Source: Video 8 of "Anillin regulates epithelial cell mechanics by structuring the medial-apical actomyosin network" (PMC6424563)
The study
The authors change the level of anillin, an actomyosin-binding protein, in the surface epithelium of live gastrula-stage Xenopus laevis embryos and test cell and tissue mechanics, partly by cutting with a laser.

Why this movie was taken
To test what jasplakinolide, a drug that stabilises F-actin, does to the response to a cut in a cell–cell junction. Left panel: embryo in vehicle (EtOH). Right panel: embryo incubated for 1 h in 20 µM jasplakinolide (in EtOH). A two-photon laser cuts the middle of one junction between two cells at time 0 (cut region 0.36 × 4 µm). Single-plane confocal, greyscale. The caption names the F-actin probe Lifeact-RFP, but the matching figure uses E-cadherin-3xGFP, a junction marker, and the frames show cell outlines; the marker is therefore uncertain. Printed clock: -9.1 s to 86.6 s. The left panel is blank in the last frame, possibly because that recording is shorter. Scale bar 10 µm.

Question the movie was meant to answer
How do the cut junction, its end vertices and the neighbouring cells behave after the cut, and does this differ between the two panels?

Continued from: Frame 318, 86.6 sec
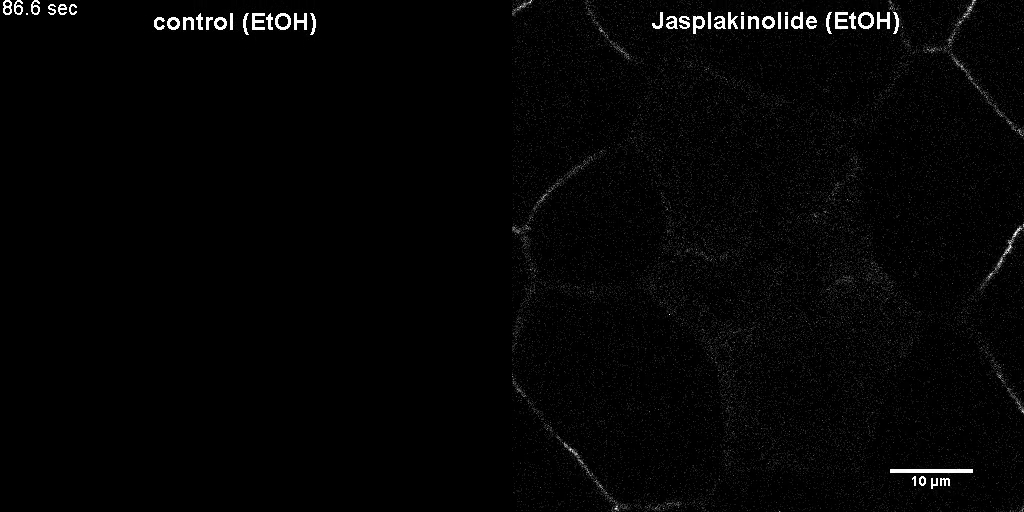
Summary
The frog gastrula surface epithelium is a sheet of adherent cells whose junctional and apical actomyosin pull on shared vertices. Before the cut these pulls balanced and both sheets stayed still (-9.1 to -3.9 s). By 0.0 s the laser had damaged one junction in each, and the control vertices were already 0.3 µm further apart.

In the control, the end vertices crept apart by about 4 µm by 38.8 s without slowing, while the junction arms shortened and an end cell was carried outward. Simple passive relaxation would slow, so contraction or progressive failure of remaining links probably contributes. From 43–45 s the stumps forked and the flanking cells' contact peeled away at both ends. The end cells' facing borders were nearly 30 µm apart by 64.6 s and slowing, when that recording ended.

In the jasplakinolide-treated sheet, the cut arms drew back at least as far, but the vertices did not separate through 38.8 s. The stumps forked at about 44 s, yet the borders parted only from about 56 s, reaching 24 µm by 82.8 s. Peeling passed one adjacent vertex from about 65 s. Later dimming and new strands (84.0–86.6 s) probably reflect a focal shift through a bent sheet.

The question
The movie answers this partly. The responses clearly differ: between 0.0 and 38.8 s the control vertices separate and its neighbours move, whereas the treated vertices hold although the gap between the arms widens from about 1 to 9 µm. Both cut junctions begin to fail at their ends at 43–45 s. By 64.6 s the control borders are about 12 µm further apart than the original junction length, the treated ones about 4 µm, and the control network is more displaced. The treated sheet therefore yields later and less rather than not at all.

The cause remains unresolved. Jasplakinolide could stiffen or brace the cortex or lower tension. The ragged treated break at 0.0 s could mean a less complete cut, although the later retraction of both arms weakens that. With one embryo per condition, focus changes and no control after 64.6 s, neither mechanism nor reproducibility is established.

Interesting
1. Stumps fork almost together in the two embryos (43–45 s), although only the control vertices had separated. Once the borders part, both openings widen at about 0.3 µm/s on average. End-vertex failure may therefore depend on time, local damage or pull across the cut, not only displacement. I am fairly confident of the timing, but not the cause; coincidence is possible. Repeated cuts with tricellular-junction, membrane and myosin markers, imaged in z-stacks, would test this.

2. Arm retraction and vertex movement come apart: treated arms shorten while their vertices stay put. Medial-apical actin bundles, which jasplakinolide produced in another embryo of this study, might brace the vertices. I am fairly confident of the difference and unsure of the explanation. Cutting the apical cortex before the junction, with an actin marker, would test it.

3. End-cell borders facing the opening dim as the flanking contact peels away. E-cadherin without a partner may disperse, or the border may tilt out of focus; I have low confidence in either. Volumetric imaging of E-cadherin alongside a membrane marker would distinguish these, and would show whether the flanking cells stay separate and intact.

